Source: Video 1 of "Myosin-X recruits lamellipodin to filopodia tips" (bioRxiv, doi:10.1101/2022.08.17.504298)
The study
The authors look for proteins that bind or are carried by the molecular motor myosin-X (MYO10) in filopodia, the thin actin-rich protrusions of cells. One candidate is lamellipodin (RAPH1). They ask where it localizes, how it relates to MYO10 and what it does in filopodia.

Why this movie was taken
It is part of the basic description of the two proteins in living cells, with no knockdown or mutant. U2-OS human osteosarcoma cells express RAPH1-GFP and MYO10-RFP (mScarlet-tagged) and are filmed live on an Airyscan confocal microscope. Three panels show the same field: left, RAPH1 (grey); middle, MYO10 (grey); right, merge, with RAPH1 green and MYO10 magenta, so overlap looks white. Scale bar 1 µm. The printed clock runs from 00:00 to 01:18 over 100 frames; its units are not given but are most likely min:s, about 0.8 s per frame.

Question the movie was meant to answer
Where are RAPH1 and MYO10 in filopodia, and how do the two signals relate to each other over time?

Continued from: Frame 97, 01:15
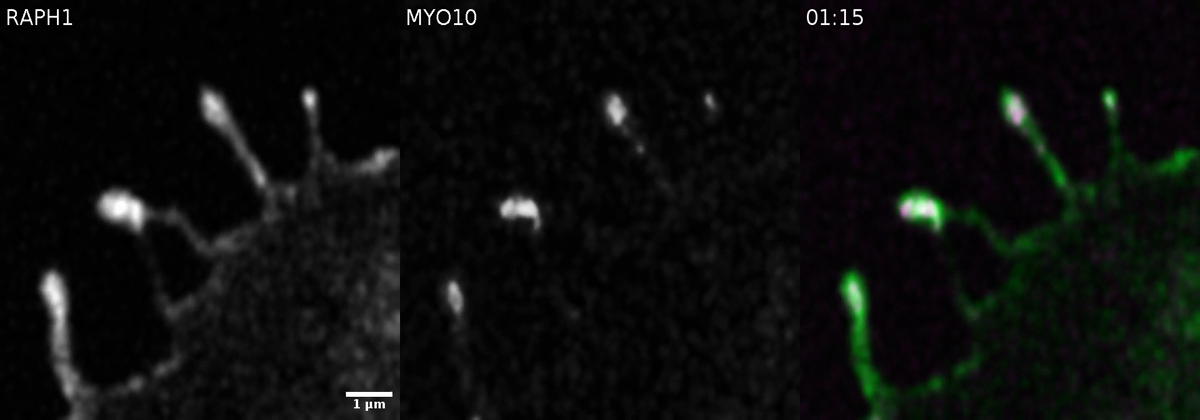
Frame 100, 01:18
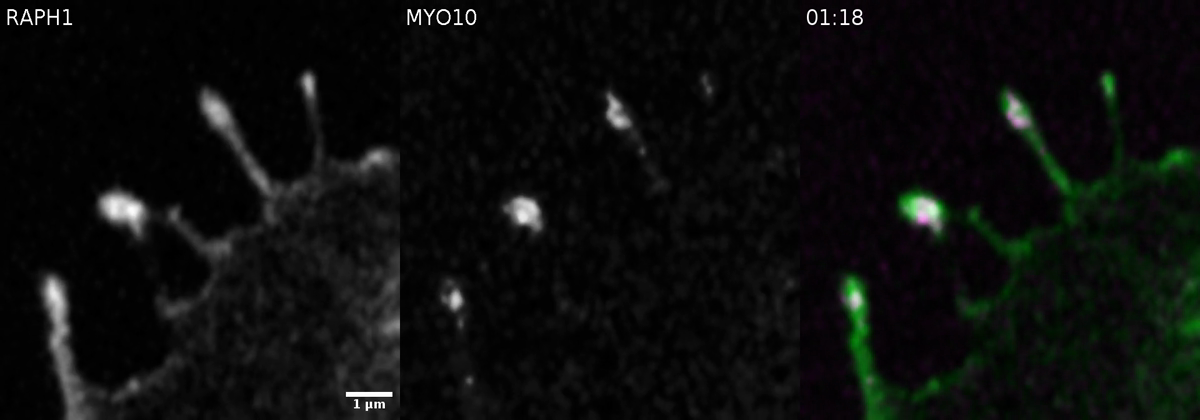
The new filopodium on the upper edge keeps growing to the end of the movie. Its tip advances another 0.3 µm or so in about 3 s, and RAPH1 and a flickering MYO10 spot go with it.

At the lower mature tip, MYO10 gathers from a hooked row of lobes into one compact cluster. RAPH1 stays more extended, reaching past MYO10 at the outer end and trailing toward the left filopodium's shaft. The joined pools may be mixing further, though the two proteins still differ in their arrangement.

The mature shaft's outer segment fades, leaving a small RAPH1 knob without clear MYO10 at the visible shaft end, while the left shaft fades too. Since that shaft faded and returned before, tilting out of focus is likelier than severing, but local thinning is possible.

Overall, RAPH1 and MYO10 share tips through initiation, growth and retraction, with RAPH1 also along shafts and edge. The upper mature tip's MYO10 cluster ends about a third smaller than it began, while the lower one keeps its size, so even lasting pools can change. Transport of RAPH1 by MYO10 remains unproven.

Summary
Filopodia are actin bundles that grow at their tips, and in this cell the tips concentrate RAPH1 and MYO10. RAPH1 also lines shafts and the cell edge, probably through membrane or actin binding, while MYO10 is sparse there. Two mature filopodia keep both proteins throughout, although the upper one's MYO10 cluster shrinks by about a third, mostly after 00:48. New filopodia bud from the RAPH1-lined edge at about 00:09 (left) and 00:14 (middle); on the upper edge, a site marked by both proteins from about 00:57 buds by 01:06. They elongate at roughly 0.1–0.2 µm/s, with a brief faster push after the middle bud forms, probably driven by actin assembly. Two young protrusions converge by 00:22. The resulting filopodium passes the upper mature one by 00:41, stalls near 00:53, retracts, and appears to zipper onto it by 01:06. The left filopodium crosses the lower mature tip, shows its own tip complex at 00:48, then shortens into that tip by 01:06. The curved process, whose tip complex comes into focus at 00:48, draws back nearly 1 µm from about 00:57 to the end with both proteins at its tip. Changes in focus explain some apparent losses, especially of shafts.

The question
RAPH1 and MYO10 co-localize at filopodial tips, with MYO10 much more tip-restricted; the movie answers this clearly (00:00, 00:48, 01:18). It partly answers how they relate over time. Both are already at the three new sites as buds form (00:09, 00:14, 00:57–01:06), MYO10 weakly, and they move together during growth (00:22–00:41, 01:10–01:15) and retraction (00:58–01:06). MYO10 flickers at small tips while RAPH1 is steadier, so their ratio varies from moment to moment; slow changes in the ratio are hard to judge because the MYO10 display appears rescaled in every frame. Recruitment order stays open, since both proteins also lie along the edge beforehand. The movie does not show binding, dependence or MYO10 carrying RAPH1. Lamellipodin can also be held by free barbed ends directly (PMC4543927), and MYO10 at tips has been proposed to act as a sink that captures diffusing integrin instead of carrying it (PMC5651867); either would look similar here. Single MYO10 molecules run toward tips at about 1 µm/s in other cells (PMC5077179), which would move them most of a micrometre between frames, so runs along these shafts would be missed.

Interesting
1. Both proteins mark future filopodia: RAPH1 thickenings with weak MYO10 precede the buds at about 00:14 and, from 00:57, on the upper edge. They might be gathered together at initiation sites, perhaps with Ena/VASP. Confidence is moderate for their shared presence but low for any role: there are few events, and RAPH1 lines much of the edge. Test with endogenously tagged proteins, an actin marker, and acute RAPH1 or MYO10 depletion.

2. Touching tip complexes abut without clear mixing (01:06), then the lower pair becomes more compact, with RAPH1 extending beyond MYO10 (01:18). Tip proteins may stay tethered to their own bundles before slowly exchanging. Confidence is low because depth overlap could mimic this. Test with fast volumetric imaging and photoconversion of one tip.

3. RAPH1 at the lower mature tip is slightly wider than MYO10, looking like a rim around a MYO10-rich core (01:18), and MYO10 fluctuates more at small tips. RAPH1 may be held at the membrane while motors occupy the bundle and turn over separately. Confidence is low: the difference is only about 0.05–0.1 µm, and display scaling and noise contribute. Test with two-colour super-resolution and FRAP of each protein.

